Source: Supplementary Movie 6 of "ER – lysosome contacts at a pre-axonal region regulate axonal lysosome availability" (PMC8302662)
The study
The authors change the shape or position of the endoplasmic reticulum (ER) in cultured rat hippocampal neurons and ask whether this affects late endosomes/lysosomes.

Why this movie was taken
To compare lysosomes when ER tubules are moved by a motor. Neurons transfected at day 5 in vitro express the ER-tubule protein SBP-RTN4 alone (control), with Strep-KIFC1 (minus-end motor, pulls ER tubules into the soma) or with KIF5A-Strep (plus-end motor, pulls them into the axon). The opening section shows three somas side by side in that order: LAMP1 (late endosomes/lysosomes) green, cell fill blue; overlap looks cyan. The last section shows one SBP-RTN4 + KIF5A-Strep neuron where soma meets axon: left, LAMP1 green and neurofascin (NF, axon initial segment) magenta; right, LAMP1 alone in inverted grey. Dashed lines outline the cell; an orange box marks the pre-axonal region. Intermediate sections were not checked. Live spinning-disk imaging; the study used 1 or 1.5 s intervals for 120 or 300 s, but which applies here is not stated. Scale bars 5 µm.

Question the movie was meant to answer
Do the appearance and movement of lysosomes differ between these ER-tubule positions, and what do lysosomes do near the start of the axon?

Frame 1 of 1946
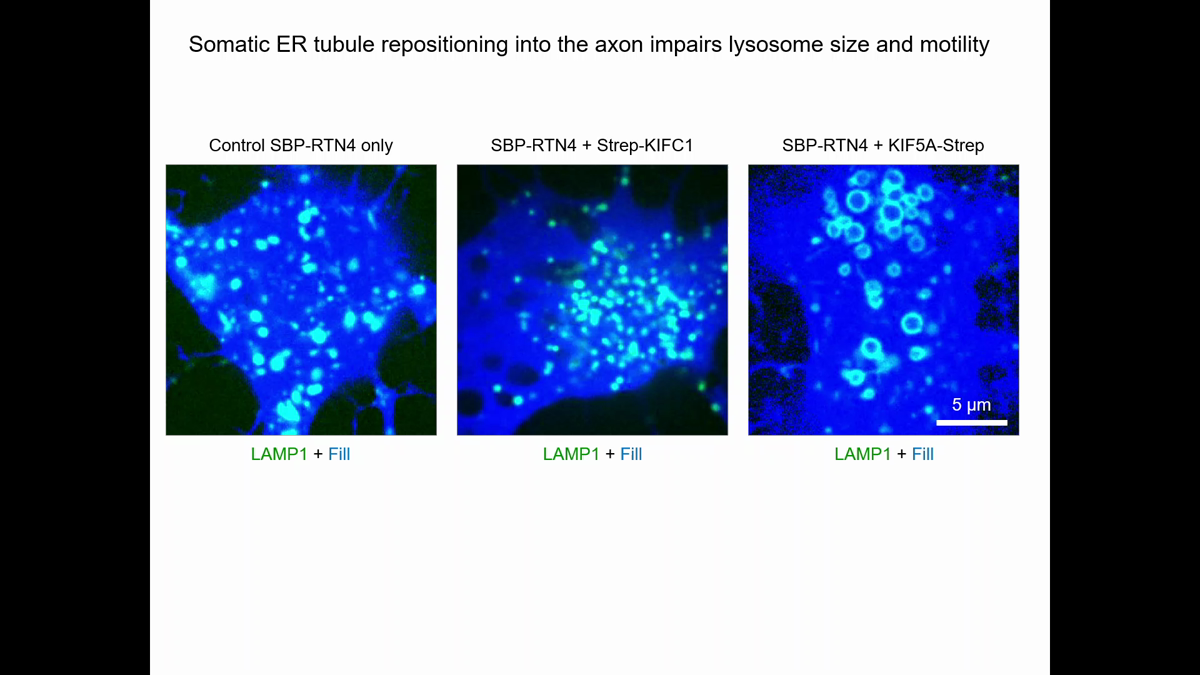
These neuronal cell bodies hold late endosomes and lysosomes, which degrade cargo, constantly fuse and divide, and travel along microtubules, some of them into the axon. In other cells, ER tubules touch these organelles and help mark where they divide. The experiment uses streptavidin-tagged motors to grip SBP-RTN4 and haul ER tubules toward the soma (KIFC1) or into the axon (KIF5A), asking whether the lysosomes left in the soma then change. The ER itself is not labelled here, so its position is inferred from the constructs.

The lysosomes already differ between the three cells. In the control, LAMP1 marks mostly compact organelles of mixed size, some elongated, scattered through the soma. With KIFC1, many small LAMP1 organelles crowd into one part of the soma, perhaps following the gathered tubules. With KIF5A, many are enlarged: LAMP1 sits in the limiting membrane and now outlines an unlabelled lumen, making rings up to about 1.5 µm across, some of them clustered, with smaller organelles remaining.

Losing somatic tubules probably reduces fission, so that continuing fusion enlarges the organelles, but osmotic swelling or stress from motor expression could look similar. One cell per condition cannot settle this, and a single frame says nothing yet about motility.

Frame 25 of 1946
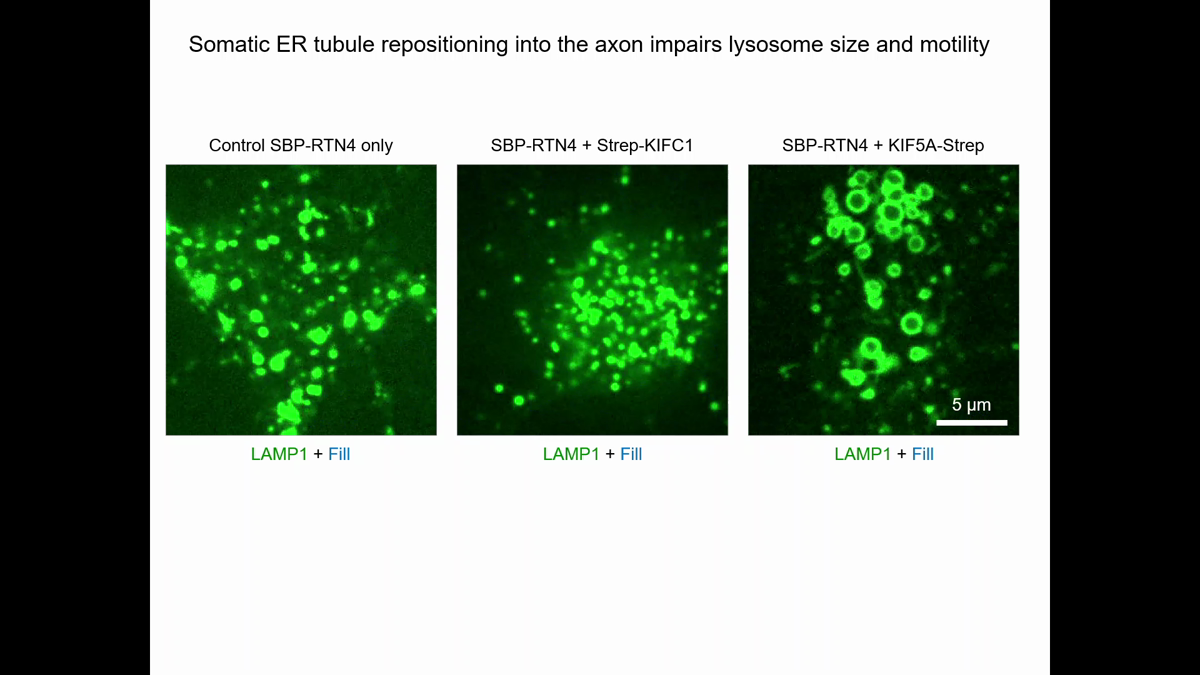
The lysosomes have not visibly changed: in all three cells nearly every LAMP1 organelle keeps its place, size and neighbours. The cell fill is no longer displayed, and this may be almost the same moment of imaging, so the match says nothing yet about whether KIF5A slows lysosomes.

Without the fill, fainter LAMP1 membrane is easier to see in the KIF5A soma. Besides the large rings, the cell holds small, dim organelles and a few thin LAMP1 processes, including one reaching from a pair of touching organelles toward a ring nearby. It was already faintly present before, so it did not form over this interval. The enlarged organelles can therefore probably still be drawn into tubules, perhaps by motors pulling on their membrane. In other cells, ER contacts help sever such tubules, so a defect could lie in scission rather than in tubule formation, but one persisting process cannot show that, and touching organelles need not be fusing or dividing.

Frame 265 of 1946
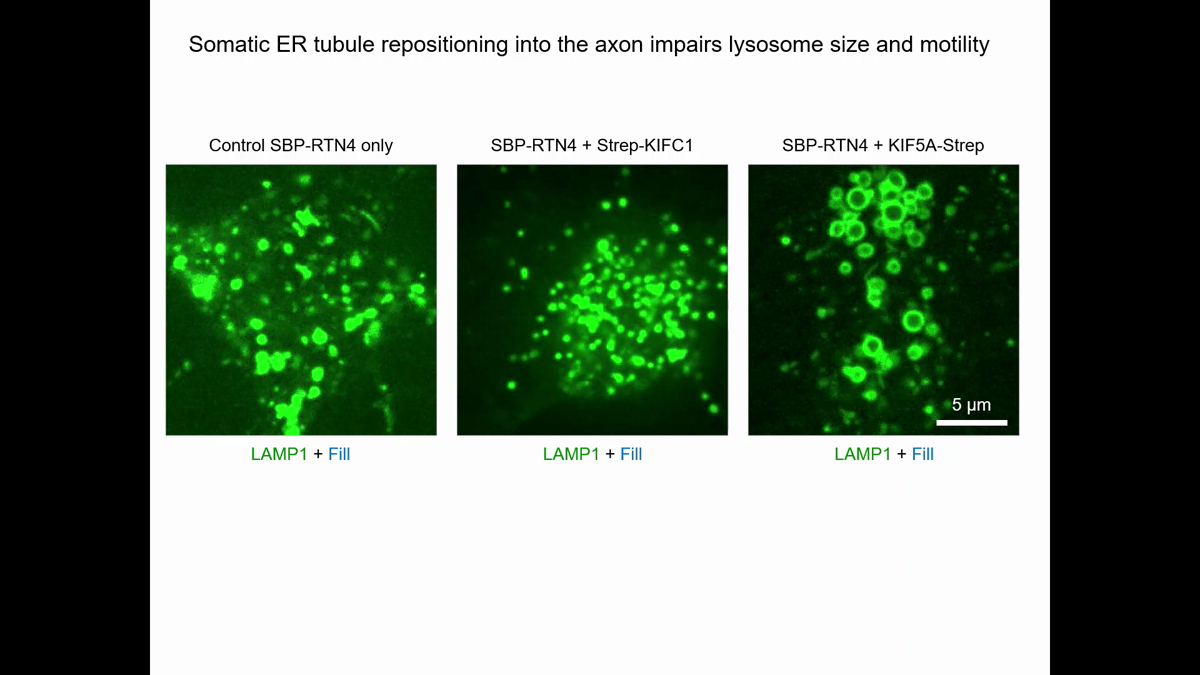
The KIF5A soma now shows a split in behaviour: its enlarged lysosomes stay almost fixed while smaller ones still travel. The largest rings keep their size and neighbours, so the enlargement arose before imaging and is stable at this timescale. Meanwhile a small LAMP1 organelle beside the ring cluster moves about 2 µm away from it, in steps with a pause. Microtubule transport therefore probably still works here, and the rings may be held back by size, crowding or tethering.

Stillness is not unique to KIF5A: in the control many large organelles also remain near their places, while smaller ones relocate and elongated ones change shape. Overall the LAMP1 pattern is best preserved with KIF5A, less in the control and least with KIFC1 (correlation from start to end of the interval about 0.7, 0.5 and 0.2). Small organelles lose overlap after small shifts, so this ranking partly reflects size, not speed alone.

With KIFC1 the crowd persists while its members reshuffle. At its edge, a loose group of small lysosomes rounds up into one larger LAMP1 body, by fusion or by packing too tight to resolve. No clear fission is seen, so a scission defect remains a guess.

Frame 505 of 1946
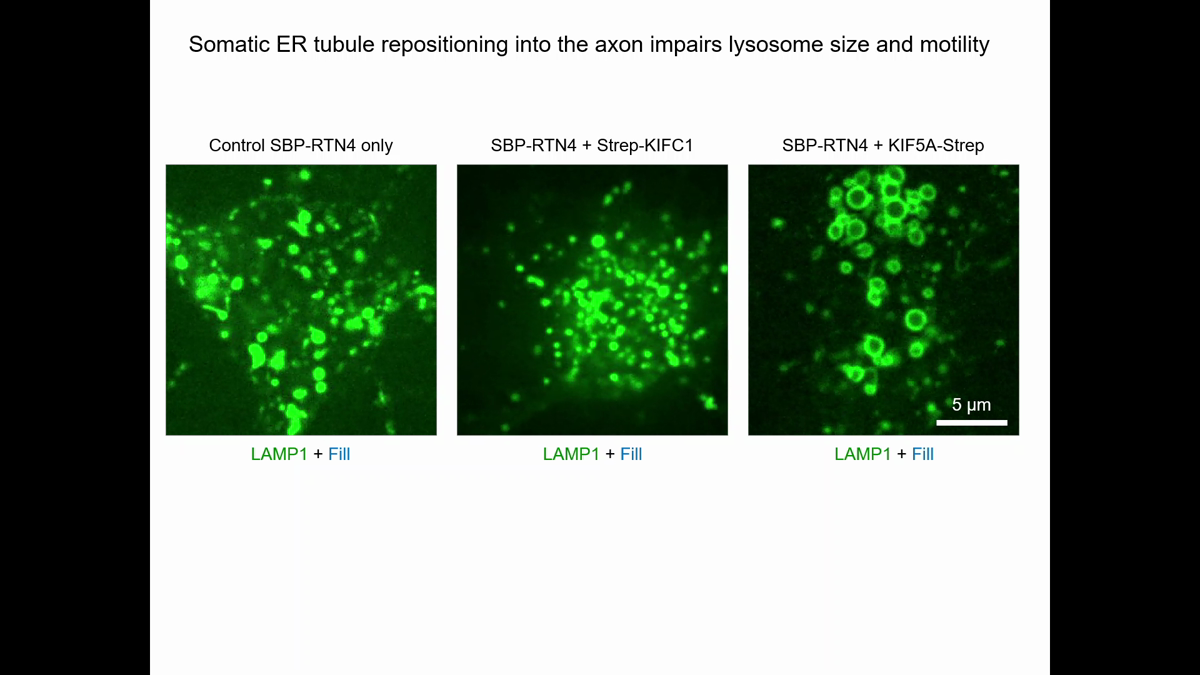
The KIF5A soma's enlarged lysosomes remain nearly fixed, yet thin LAMP1 tubules beside them stay active. At the edge of the ring cluster, one tubule bends, appears separate from the rings, lies against the cluster again, then is no longer visible as a tubule. It could have retracted, left the focal plane or been cut, so scission is not shown. Meanwhile the neighbouring rings neither shrink nor visibly merge, and the touching pair stays together. Membrane can thus still be drawn into tubules in this soma, without visible relief of the enlargement.

The control continues to turn over: its compact clump beside the cell edge loosens into smaller organelles and a thin, bent tubule, and larger organelles change shape and regroup. This could be separation of clustered lysosomes rather than fission. With KIFC1, small lysosomes keep exchanging places within the crowd, as expected if they remain mobile but confined; the rounded body at its edge persists, which suggests a lasting union rather than a passing contact. The contrast now favours reduced mobility of the enlarged KIF5A lysosomes, probably because of size or crowding, in this one cell.

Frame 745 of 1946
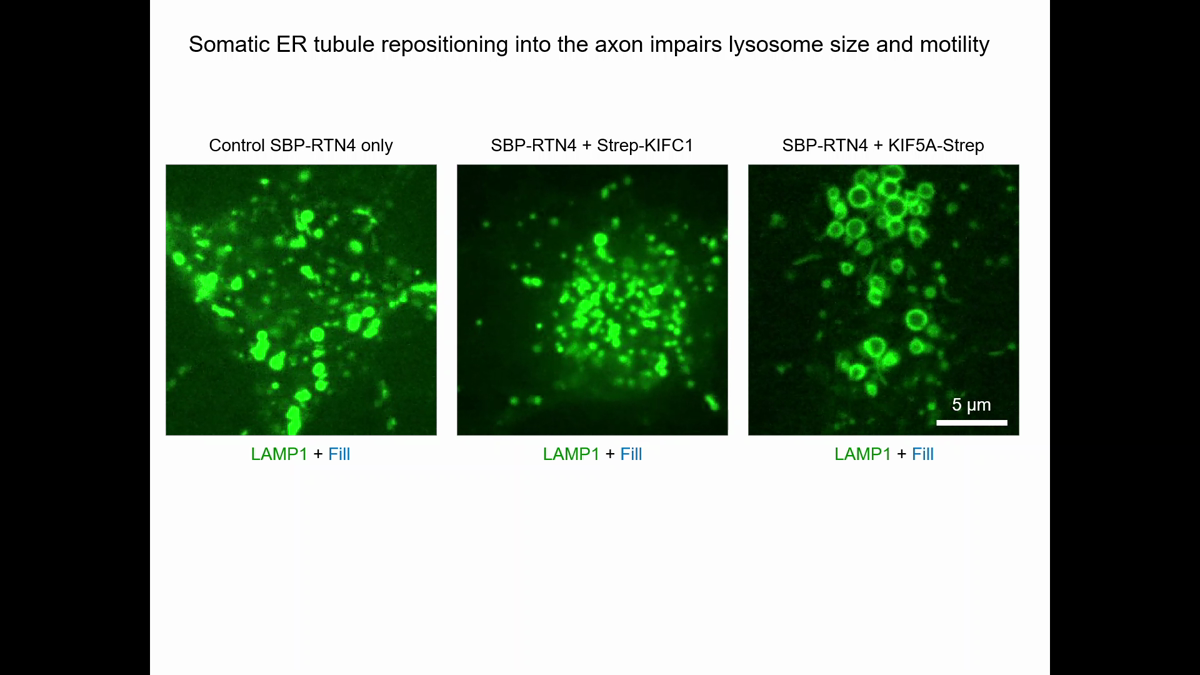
The KIF5A soma still forms or carries thin LAMP1 tubules while its enlarged lysosomes stay in place. Beyond the edge of the ring cluster, a bent tubule is present early in the interval, and similar ones recur there until a straighter one, roughly 2 µm long, lies clear of any ring. On the opposite flank another tubule, about 2.5 µm long, appears microns away from every ring and is later gone. Such tubules are probably separate tubular lysosomes, although a link outside the focal plane is possible and scission is not seen. The rings do not visibly shrink, and the touching pair keeps its partner.

The control keeps reorganising: its loosened edge clump becomes compact again, which supports reversible clustering over fission. Several of its large organelles also hold position, and typical drift of large bodies is similarly small in both cells. Large size therefore probably limits movement generally; the KIF5A cell differs more in how seldom its large bodies make excursions.

With KIFC1, small lysosomes line up in a short chain below the rounded body at the crowd's edge, as if sharing a microtubule or docking on it. The crowd persists, consistent with local movement under confinement.

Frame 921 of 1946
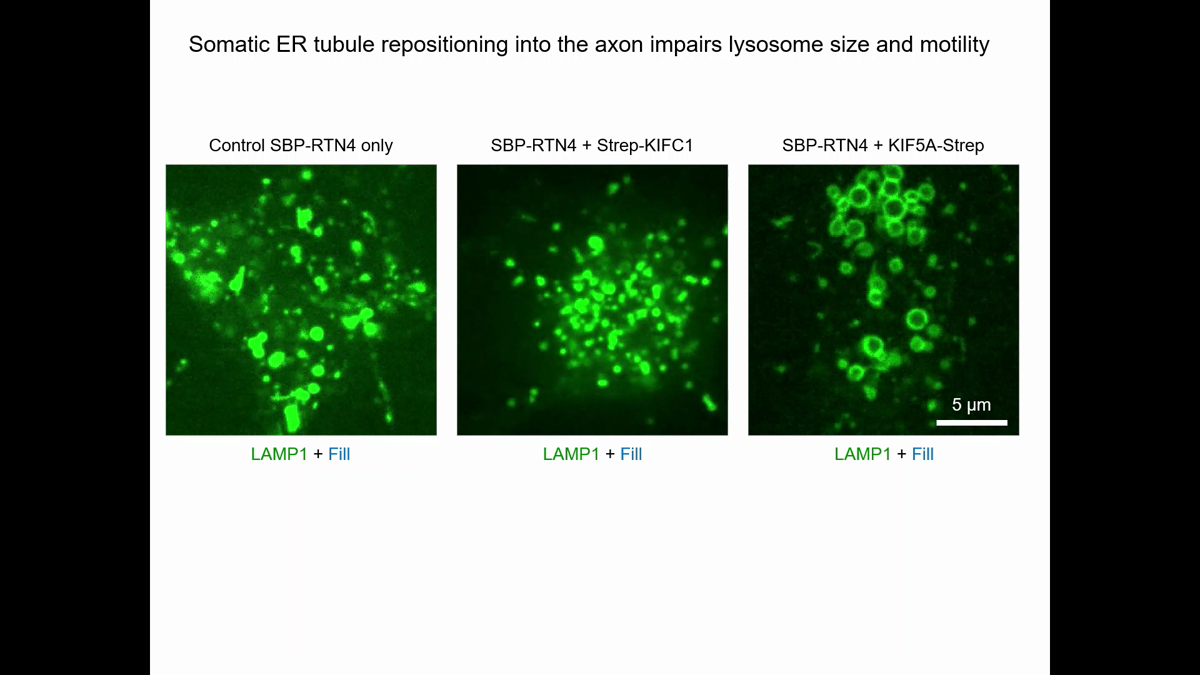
The control soma's lysosomes are being reshaped while holding position. Beside the edge clump, a rounded LAMP1 organelle gains a thin, tapered extension midway through the interval, with a separate thin tubule just beyond it; the extension then thickens into a wedge about 1.7 µm long. This is probably membrane pulled along a microtubule by motors, although a tubular lysosome docking against it would look the same. No piece is seen to detach. Toward the cell's narrow end, one of two neighbouring round lysosomes shifts beside a thin, lateral tubule that appears late.

The KIF5A soma keeps its rings and touching pair. Its straight tubule recurs in nearly the same place through most of the interval, and only at the end is a short hooked one there instead, as if it recoiled or was replaced. Tubules thus occur in both cells, so their presence alone does not distinguish KIF5A; the stable enlargement still does.

With KIFC1, the rounded body at the crowd's edge takes on a hooked extension where the chain of small lysosomes met it, probably by docking or fusion. Other lysosomes become more evenly spaced and some peripheral ones relocate, so confinement is looser than tight packing would imply.

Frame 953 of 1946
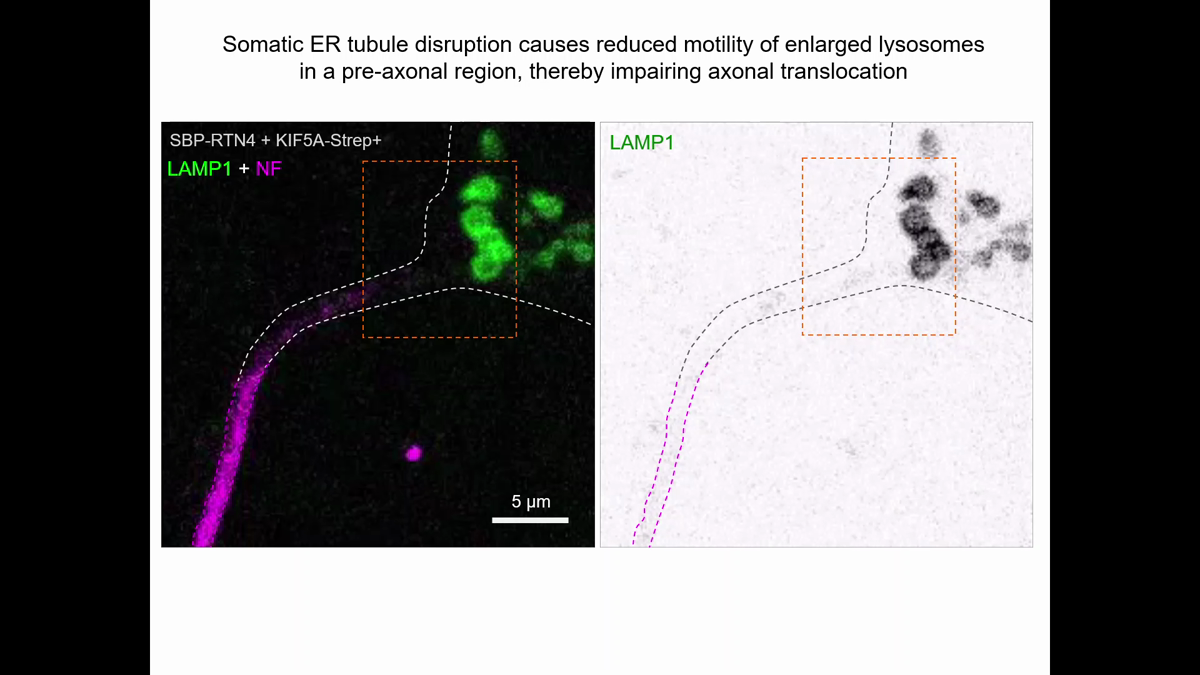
The system is now a different KIF5A neuron, seen where its soma funnels into the axon; the three earlier somas did not visibly change before this switch. In other work, this pre-axonal region is where lysosomes are sorted onto microtubules for kinesin-driven entry into the axon. Here several enlarged LAMP1 organelles, up to about 2 µm across, sit touching in a row in the soma just before it narrows, with others deeper in. Some show a brighter rim, like the rings in the earlier KIF5A soma.

Neurofascin, which marks the initial segment, is weak at the axon's start and strengthens further along. The axon itself holds only very faint LAMP1 signal, so few lysosomes are inside at this moment. The organelles are about as wide as the axon, so size could hinder entry, but poor motor engagement or tethering would look the same. The on-screen title gives the authors' conclusion; this first view shows position, not motility, and lacks a control.

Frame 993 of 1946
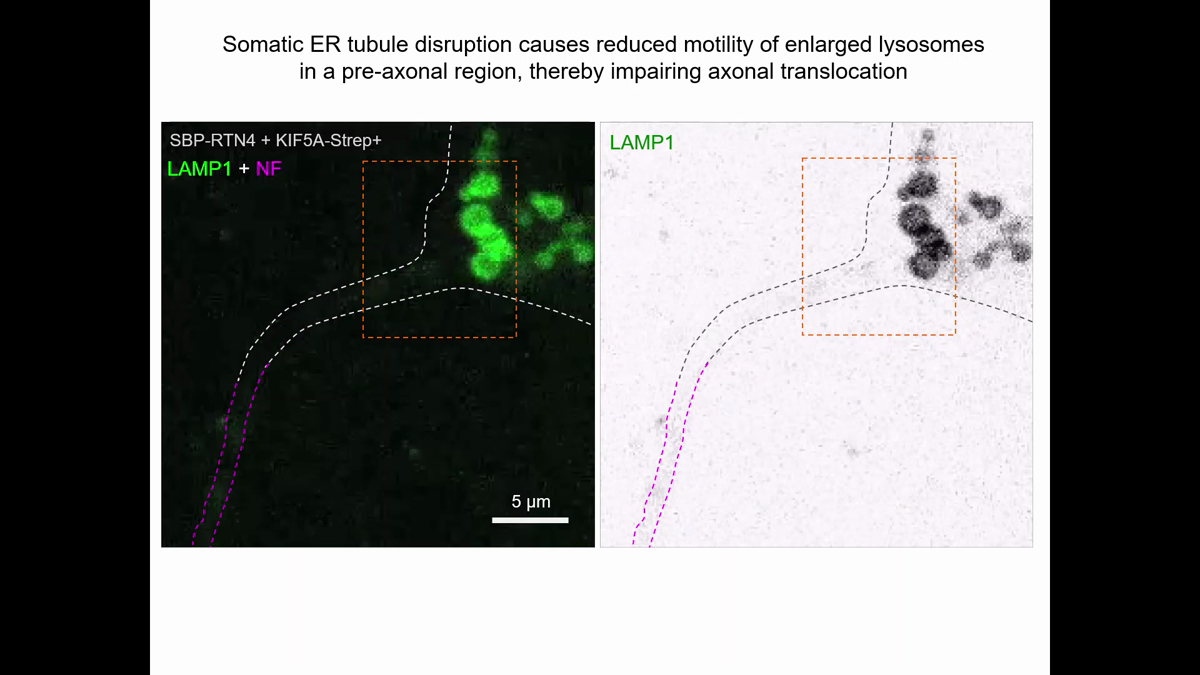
The enlarged lysosomes at the mouth of the axon are holding their places but not their exact shapes. The lower three in the row keep the same positions and contacts, with LAMP1 again outlining a dimmer lumen in the lowest ones, and none advances toward the axon. The uppermost organelle of the row becomes rounder, with a small LAMP1 lobe beside it. Just above it, a single oval organelle gives way to a narrower, beaded profile. Deeper in the soma, an elongated organelle also resolves into a larger round body with a smaller one attached or adjacent.

These changes probably reflect motors tugging on membrane or small lysosomes shifting against large ones; rotation or focal drift could look similar, and no fission is shown. The axon still holds only faint LAMP1 signal, with no clear entry. Neurofascin is simply no longer displayed, so its disappearance does not mean the initial segment was lost.

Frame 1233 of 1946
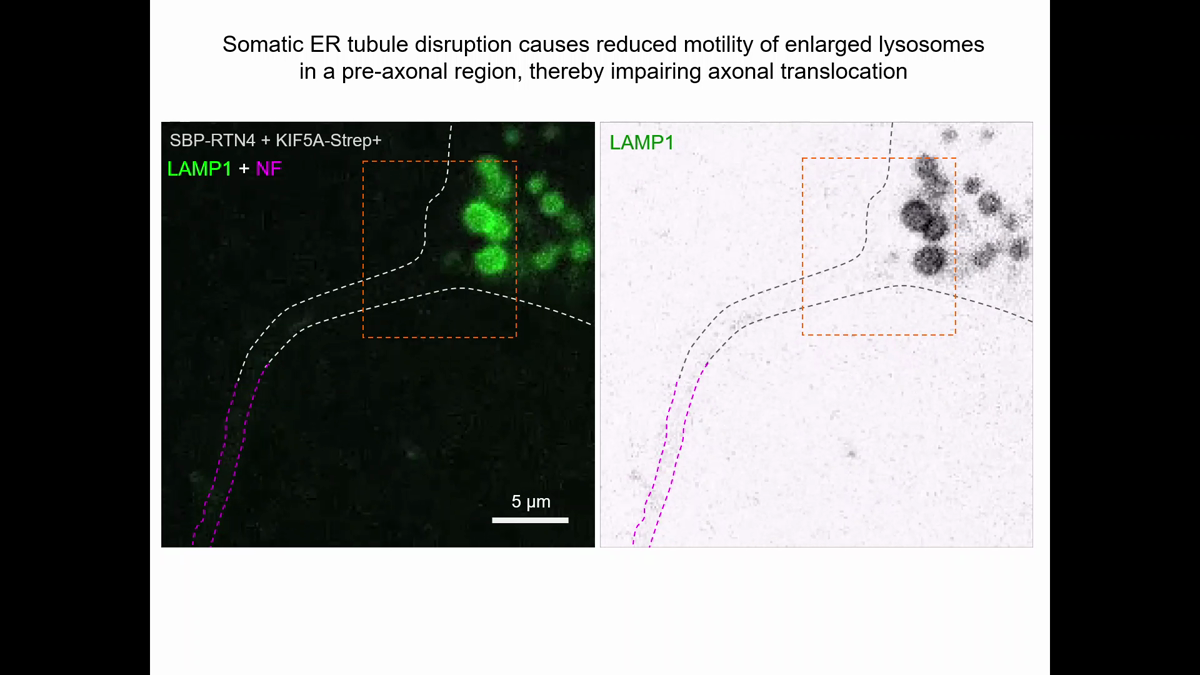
The enlarged lysosomes at the axon's mouth can move and rearrange, but make no net progress into the axon. The row first packs into a continuous column, then opens: the lowest organelle, about 2 µm across, shifts roughly 1 µm toward the axon, loses contact with the pair above, then returns to nearly its starting place. Such a reversible excursion could reflect brief engagement, competition between opposing motors, or elastic tethering and jostling. It makes rigid immobilisation less likely, and contacts within the row are not permanent. A smaller organelle on its soma side slides against it until the two overlap.

The axon is not empty of traffic. A faint, elongated LAMP1 carrier comes in from the distal axon, travels about 10 µm toward the soma and slows where neurofascin weakens; a second follows, and faint signal then continues somaward. This is the direction dynein would drive, since axonal microtubules point their plus ends away from the soma. Thin carriers can thus move through the neurofascin segment while the large bodies stay behind.

Deeper in the soma, the large body and its smaller neighbour come apart, by fission or undocking. A faint LAMP1 organelle appears just ahead of the lowest one.

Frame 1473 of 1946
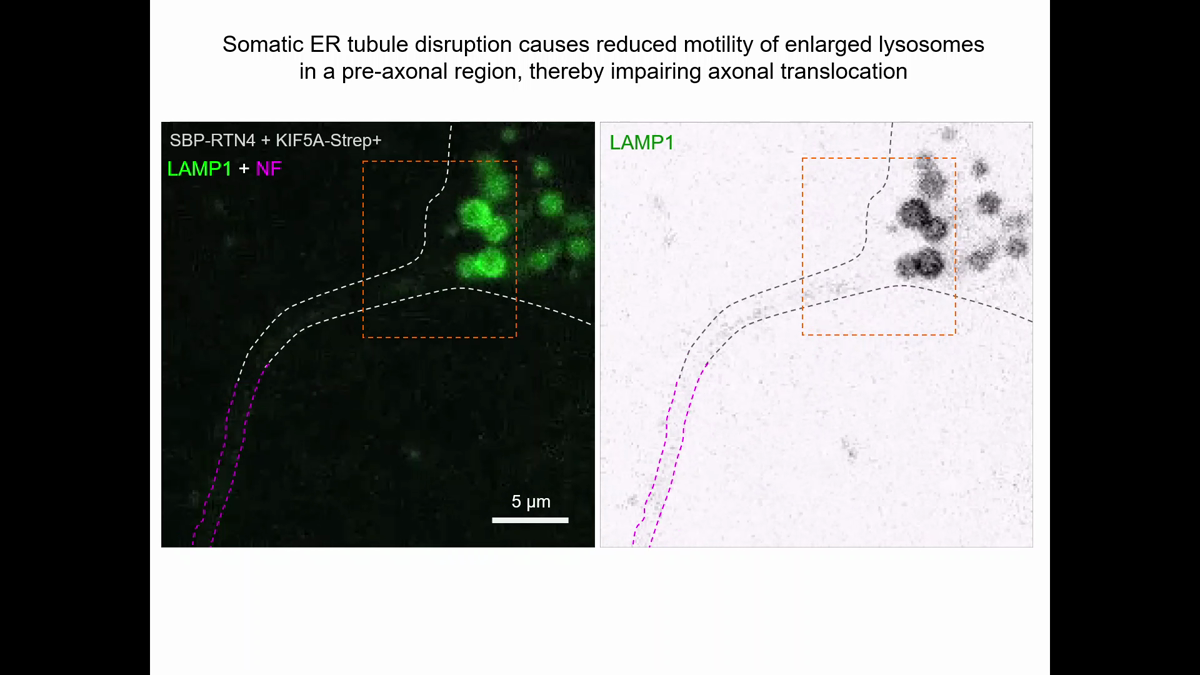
The large lysosomes at the axon's mouth still make reversible excursions without entering. The lower member of the touching pair swings about 3 µm toward the axon side, bridging its partner and the lowest organelle, then returns, and the column opens again. Brief pulling followed by recoil, or opposing motors, is probable. Meanwhile a smaller organelle, about 1.3 µm across, emerges on the soma side of the lowest body, becomes hidden by it, and reappears on its axon-facing side. It has probably passed over or under that body rather than budded from it.

Thin LAMP1 membrane does enter the axon. Near the end of the interval a faint streak several micrometres long forms ahead of the cluster and advances about 6 µm down the axon, as a tubular carrier driven by plus-end motors would. Which organelle supplied it is unresolved. Earlier, faint carriers inside the axon again move toward the soma.

Small size alone does not ensure entry: a much smaller LAMP1 organelle, first resolved ahead of the row, relocates about 2 µm along the cell edge, away from the axon, and stays near the pair. Deeper in the soma, the parted body and neighbour touch again and part, favouring reversible docking over fission.

